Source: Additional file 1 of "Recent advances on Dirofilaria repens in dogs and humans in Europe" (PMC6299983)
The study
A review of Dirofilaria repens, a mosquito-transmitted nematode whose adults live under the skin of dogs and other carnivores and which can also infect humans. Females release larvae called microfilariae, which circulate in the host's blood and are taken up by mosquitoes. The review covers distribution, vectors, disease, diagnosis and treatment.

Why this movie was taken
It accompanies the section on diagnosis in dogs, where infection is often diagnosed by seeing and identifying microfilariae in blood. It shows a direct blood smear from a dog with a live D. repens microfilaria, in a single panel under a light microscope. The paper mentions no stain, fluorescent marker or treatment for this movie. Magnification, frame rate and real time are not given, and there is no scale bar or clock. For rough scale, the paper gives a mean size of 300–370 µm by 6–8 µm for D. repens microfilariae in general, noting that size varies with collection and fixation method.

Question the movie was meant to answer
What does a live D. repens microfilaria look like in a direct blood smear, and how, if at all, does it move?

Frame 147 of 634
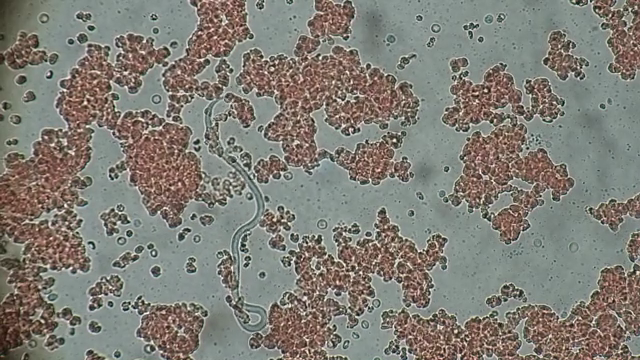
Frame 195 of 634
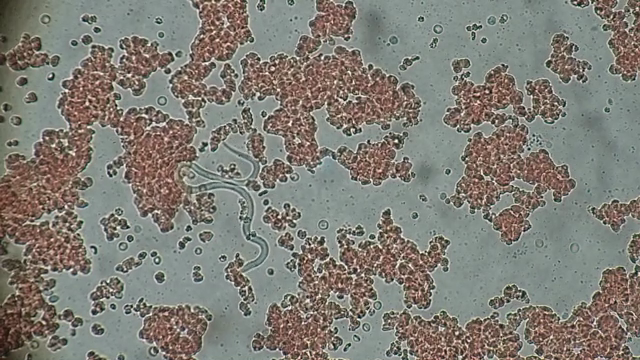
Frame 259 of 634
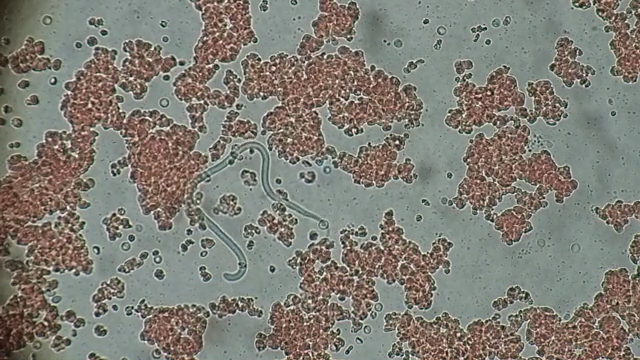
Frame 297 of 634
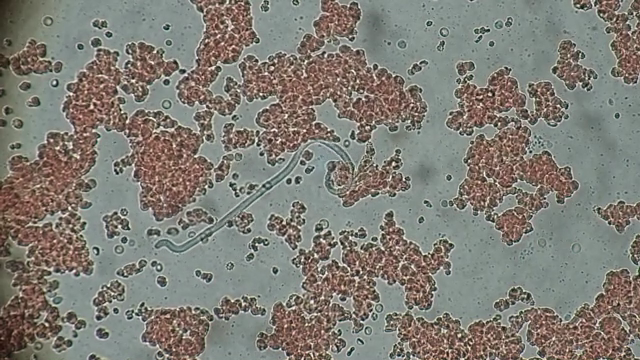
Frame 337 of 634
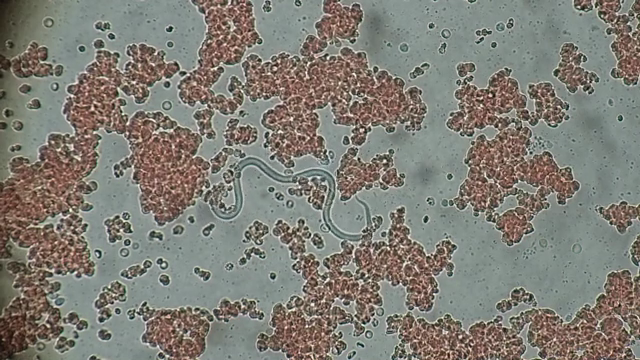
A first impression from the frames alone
Tight hooks at the head end mostly curl to the same side of the body. Facing along the body toward the head, the tight head-end hooks turn to the larva's right, as viewed, in most sampled frames: 127, 145-147, 181, 195-199, 253-259, 271, 289, 326, 434, 452, 488, 542-560, 578 and 614-633. This holds although the worm's orientation in the field roughly reverses, so the clump layout alone does not easily explain it. Clear left turns are fewer (217, 344, 362). Nematodes bend in the dorsoventral plane and usually lie on their side. If the larva does not roll, a side bias would mean a dorsal-ventral asymmetry in head-end muscle drive, muscle strength or resting curvature. The notes describe the hooks one by one but not their shared handedness. Sparse sampling and hidden tips limit confidence.

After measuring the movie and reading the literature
Worm's head bends right longer, not exclusively
In this one clip the young worm's head end was curled to its right in 60 of 99 sampled frames and to its left in 23, but it made six clear bends to each side, so no built-in sidedness is shown.

A microfilaria swims by bending its thin body, and its blunt head leads. The first reader proposed that this larva's tight head hooks mostly fall on its right and might reveal a dorsal-ventral asymmetry. The tests that claim needs, many larvae, a dorsal-ventral marker and a roll check, cannot be run on one unmarked larva.

The head is unambiguous: one end is blunt, the other tapers. I traced it every sixth frame and measured how far the last fifth of the body turns. A coarser second trace gave the same sign in 47 of 47 comparable frames. Over the scorable clip the head bends more than 45 degrees right in 60 of 99 samples and left in 23. In the claimed range, frames 127-633, it is 58 and 13 of 85. So the lean in time is real in this clip.

Three facts narrow it. First, scorable frames in the skipped opening run the other way: 10 left, 2 right, with the head seen through a clump. Second, left and right bouts number six each, and left hooks reach about 200 degrees at frames 223, 355 and 361. The asymmetry is in duration. With bouts as the units it is not significant: p=0.30, or 0.20 from frame 127, and above 0.09 for every head length and threshold tried. Third, without the last right stretch the confidence interval includes zero. With 12 bouts, though, this test is weak.

I suspected the clumps, because the last stretch lies along a lobe. The measurement did not bear this out. With few cells near the tip the head still leans right, 14 to 5 of 24, and overall the turn does not follow the side with more cells. Contact is therefore not a good general explanation.

The body axis turns about 200 degrees right during the clip, so the reversal in the field is not clearly independent of the head lean, although their timing does not match. The mid-body averages a left bend, without a frame-by-frame link to the head.

Rolling is unresolved: the body crosses itself at frames 161, 201 and 305-313. Whether "right" is one anatomical side is untested.

The source paper reports only morphology and movement; Figs 3, 5 and 8 show no motion. Brugia microfilariae bend irregularly from the head, and C. elegans has ventrally biased deep turns. Only a signed count for one D. repens larva is new. The likeliest account is two-sided head swinging with unequal dwell times.

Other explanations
1) One slow clockwise turn (transient steering). For: the tail-to-head axis turns about 200 deg right from frame 97 to 633, so the field reversal cited by the first reader may be part of the same turn. Against: head bend and axis rotation do not track each other (r -0.31 to +0.08 over lags; the 97-200 window has head +104 and rotation +8). About 15%, cause untested.

2) Intrinsic dorsal-ventral asymmetry. For: lean in cell-poor samples; mid-body leans the other way. Against: 6:6 bouts, early left hold, strong left hooks. The tests it needs (many larvae, a dorsal-ventral marker, a roll check) cannot be run here. About 12%.

3) Contact with clumps. For: 463-631 is 23 right, 0 left of 29 beside a lobe; early left bends lie in a clump (r=0.66 over 14 frames). Against: no overall relation with the side of the cells (r=0.07; -0.43 in 463+), and the lean persists away from cells. The red-pixel cell measure is crude. About 10%.

4) Rolling between bouts: self-crossings at 161, 201 and 305-313 show the body is not strictly planar, but no landmark resolves roll. It would break the link between image side and body side; not tested.

5) Tracing, head-tail or splicing error: the sign result is supported by overlays, second trace, taper and unique frames. Under 3%.

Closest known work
Nearest: PMC11161659 (opened in passages): tracks B. malayi microfilaria midlines with head and tail assigned; omega turns, bends generally starting at the head, irregular bending. Same: head-led irregular bends. Differs: another species; no side bias in the passages read. What is left as new is only a signed head-turn count for one D. repens larva.

PMC5030097 (opened): C. elegans large coils are ventrally biased, a head-curvature pulse on the body wave. Differs: free-living worm, known ventral side, large samples.

PMC6010301 (opened): C. elegans trp-1 trp-2 mutants circle ventrally (31.9 against 1.71 deg). Differs: mutant, marked anatomy.

PMC4653917 (opened): gradual curves and ventral omega turns in C. elegans acid avoidance.

PMC5688452 (opened): D. immitis microfilaria motility by video; no posture handedness in the passages read.

No signed head curvature of Dirofilaria microfilariae was found in searches 15-17, 19-21, 25-27, 31.

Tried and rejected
- Clump contact as the explanation: not supported; the lean persists with few cells near the tip and does not follow the side with more cells. This went against my first reading.
- Whole-body resting curl: not supported; mid-body leans left.
- Head lean driving the 200 deg axis turn: no positive correlation of note at any lag.
- Head-tail swap: rejected from the taper.
- Dependence on head length or hook threshold: the direction holds, significance by bout does not appear.
- One whole-body trace (607) inflated to 836 px by smoothing; removed in a check with little change.
- Automatic midline tracing not attempted, because cells hide the edges.

